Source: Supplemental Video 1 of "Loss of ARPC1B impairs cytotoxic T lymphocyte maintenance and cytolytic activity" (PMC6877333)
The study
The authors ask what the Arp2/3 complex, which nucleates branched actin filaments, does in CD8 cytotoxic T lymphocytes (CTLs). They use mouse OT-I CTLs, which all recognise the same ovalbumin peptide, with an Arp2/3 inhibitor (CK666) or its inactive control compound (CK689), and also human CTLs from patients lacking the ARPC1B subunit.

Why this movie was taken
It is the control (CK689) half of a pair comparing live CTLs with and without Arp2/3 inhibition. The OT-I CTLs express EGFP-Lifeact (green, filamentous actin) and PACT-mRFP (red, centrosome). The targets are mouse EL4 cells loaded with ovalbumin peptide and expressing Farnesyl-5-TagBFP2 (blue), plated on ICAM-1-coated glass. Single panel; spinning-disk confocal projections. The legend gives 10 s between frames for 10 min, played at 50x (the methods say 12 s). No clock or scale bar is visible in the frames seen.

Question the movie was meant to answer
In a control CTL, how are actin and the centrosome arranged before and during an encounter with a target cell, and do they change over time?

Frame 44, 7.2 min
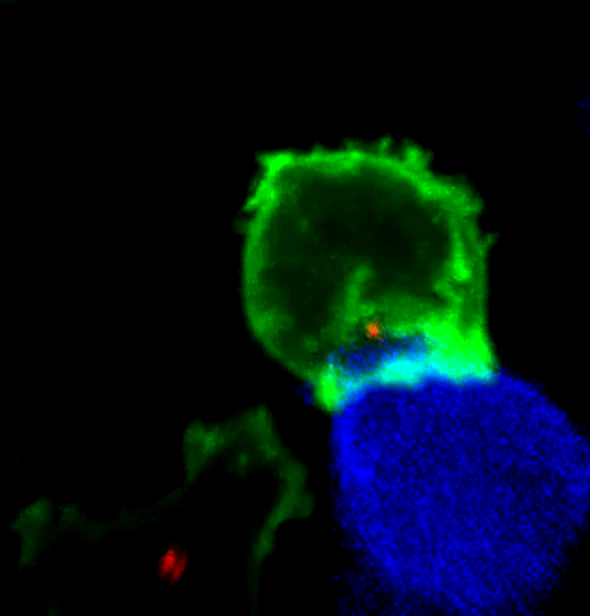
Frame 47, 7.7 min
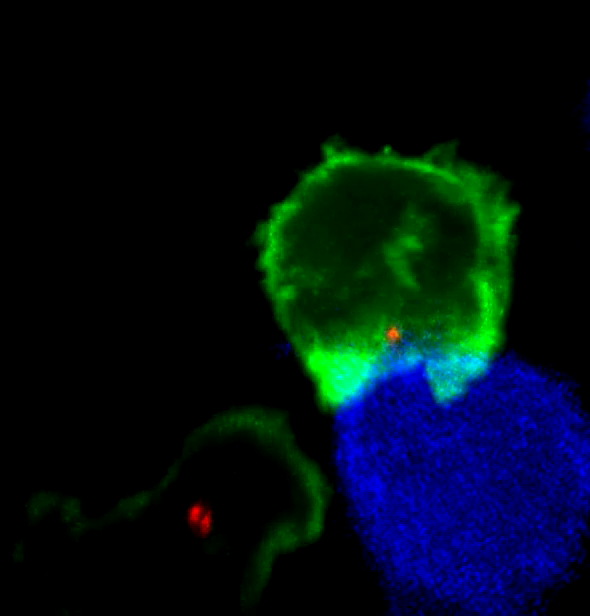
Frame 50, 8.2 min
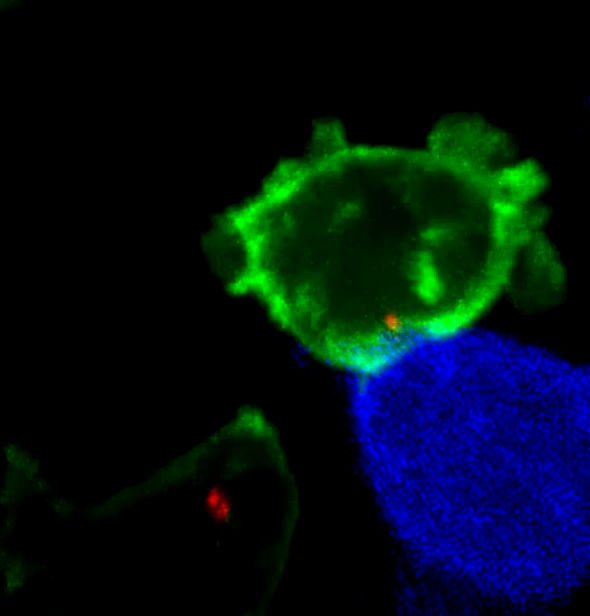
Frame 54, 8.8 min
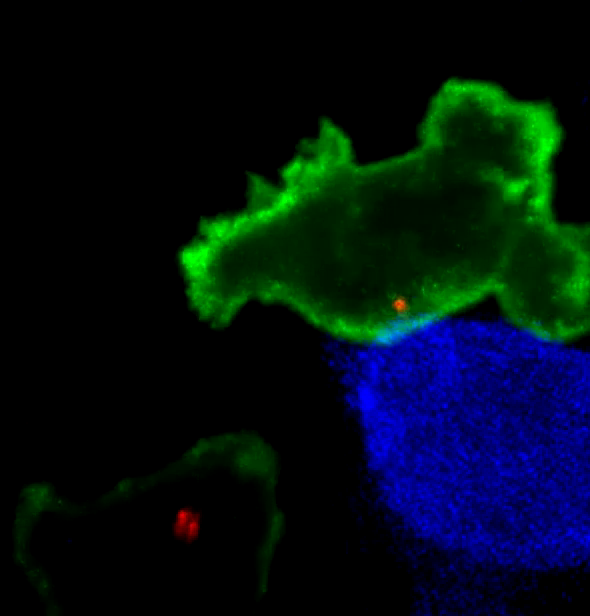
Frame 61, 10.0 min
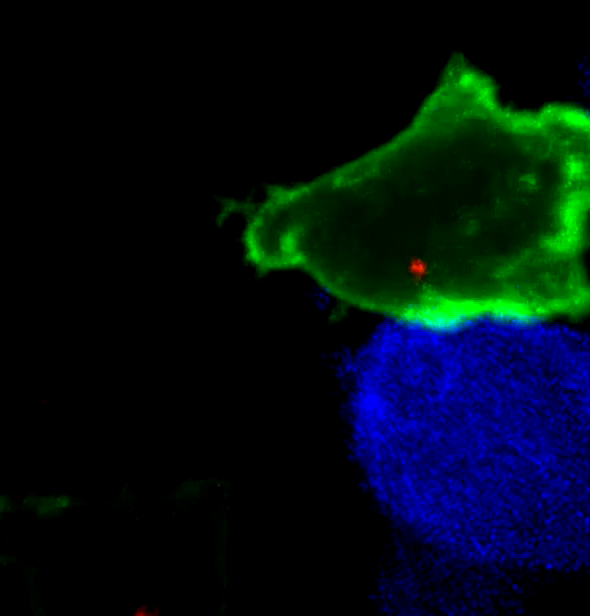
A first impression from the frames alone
Centrosome leaves the synapse before the dense actin band refills it. Seen: PACT stays beside the interface from about 7.5 to 9.2 min. It backs away by 9.3 min and is clearly separated at 9.7-10.0 min. Dense Lifeact fills the contact mainly at 9.8-10.0 min. PACT moves much more than the interface. Known: in other CTLs, cortical actin recovers after granule secretion and can end it. Inference: if recovery simply pushed the centrosome off, dense actin should come first. Here release of microtubule anchoring, or cell repolarisation, may come first, with refilling as a consequence. The diffuse Lifeact patch around PACT at 9.2-9.3 min is a competing early actin event.

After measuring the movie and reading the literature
Centrosome retreats as synapse actin refills
In the one killer T cell that can be tested, the centrosome backs about 1 µm away from the target contact in the last 50 seconds while actin there thickens; most measures put the dense actin slightly later, but the gap is about one 10-second frame or less and the cause is untested.

First, what cannot be settled: there is one retreating cell, sampled every 10 s in projection, with no granule, microtubule or detachment marker. Cause is untested.

In this control CTL the centrosome docks beside the target, then leaves it before the movie ends. The retreat is real in projection: the PACT spot stays 30-35 px from the contact edge through frame 56, then steps back to 57 px by frame 61, roughly 1.4 to 2.5 µm (estimate). The target barely moves, its overlap with the CTL is steady, and PACT does not dim. Stacks are coarse (0.8 µm), so the size of the step may be overstated.

Does dense actin come afterwards? Onset readouts say yes: 47 of 48 target-fixed windows with a clear onset start at frames 59-61, after PACT's at 57, and 19 of 20 upper-decile half-rises are later. Other readouts disagree: across all 60, only 36 half-rises are later and 24 earlier, and 7 of 9 windows centred under the centrosome brighten at frame 57 too. These are overlapping settings on one event, not replicates. The order therefore leans towards the reader but is not resolved, with a half-rise lag of about one frame or less.

The reader's competing event, diffuse actin around the centrosome at frames 56-57, is real and one frame ahead of the retreat. It is not specific: the only other comparable rise, at frame 45, was followed by approach, and random interior discs rise as much in 2.4% of cases.

Repolarisation clearly begins earlier. Side lamellipodia and a spreading cell area appear from frame 50, and the cell then slides along the target as a lamellipodium closes the gap. This matches polarity reversal in the same OT-I cells in Ritter 2015: distal lamellipodium, then centrosome retraction, with actin recovering as microtubules leave the synapse. So the reader's 'repolarisation first' is plausible and already described; 'anchor release' and 'refilling as a consequence' are untested.

The source paper does not show these frames. Its stills end 4:30 after contact, and its counts and Supplemental Fig 1 come from fixed cells. The CK666 cell shows only a small late change with flat contact actin, and the human movie opened has no centrosome marker.

What is left as new is the fine order, in 1 cell. Fast 3D imaging of many undocking events would decide it.

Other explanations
1. Centrosome released first, refilling as a consequence (about 15%). For: 47 of 48 fixed-window 3-SD onsets after frame 57; 19 of 20 p90 half-rises later. Against: 24 of 60 half-rises earlier; 7 of 9 PACT-centred windows start at 57. Anchoring and causation not measured. 
2. Local actin growth pushes the centrosome off (about 5%). For: patch at frames 56-57. Against: the only other comparable rise (frame 45) was followed by approach, and the cloud was 84-104 in frames 47-50 with no lasting retreat; retreat continues after the patch fades; contact actin near PACT at frame 51 (up to 133) matched frames 57-59 with PACT still at 31 px, though with more projection overlap. 
3. Projection tilt or vertical motion as the whole cause (about 10%). For: 0.8 µm z-steps against about 1.1 µm. Against: CTL-target overlap steady at 1,426-2,024 px in frames 52-61; the final in-plane distance from the target centre is a lower bound on the 3D distance. The size of the change may be overstated. 
4. Bleed-through, bleaching, defocus or other (about 10%, mostly unknown causes). Red was masked in green readouts; PACT does not dim.

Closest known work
Nearest: PMC4448150 (Ritter 2015, opened). Same OT-I CTLs. Same: actin polymerises at the rear first, then the centrosome retracts from the synapse into a new uropod (n=13 cells); in TIRF, actin recovers as microtubule signal leaves. Differs: centrosome can stay up to 20 min, about 2 min here; detachment there, none here. Left as new: only the 10 s-scale order of retreat and refilling in one cell, not resolved, and not found in the passages read. 
PMC6162341 (opened): actin recovers at 8:30 ± 41 s in OT-I/EL4 conjugates (PIP5K probe set); about 7 min here. No retreat order in passages read. 
PMC5559056 (Ritter 2017): not openable; cited in checks as actin recovery ending secretion. Its centrosome data are unchecked. 
PMC7614748 (opened): TCR ectocytosis and detachment. PMC8302442 (opened): PACT docking and dwell time. No retreat order in passages read. 
PMC4802043 (abstract only): centrosomal Arp2/3 actin and polarity.

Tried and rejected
Corrected after recheck: I had called the order simultaneous. That stressed half-rise and underplayed onsets, where 47 of 48 fixed-window readouts lag PACT; now 'unresolved, leaning retreat first'. I had miscounted PACT-centred windows: 7 of 9 start at frame 57, 2 of 9 at 59. 
Early patch as undocking trigger: base-rate test run; 1 of 2 comparable rises preceded retreat, the other approach. 
Drift, steady overlap, PACT dimming and red bleed-through do not explain the retreat. Whole-cell transport only partly rejected: phase correlation gives up to 13 px per frame sideways, 0-3 px upward. 
CK666 track: picks before frame 38 failed and were not used; PACT positions in frames 43-61 agree with the images. 
Onset tests use a five-frame baseline, so SDs are rough.

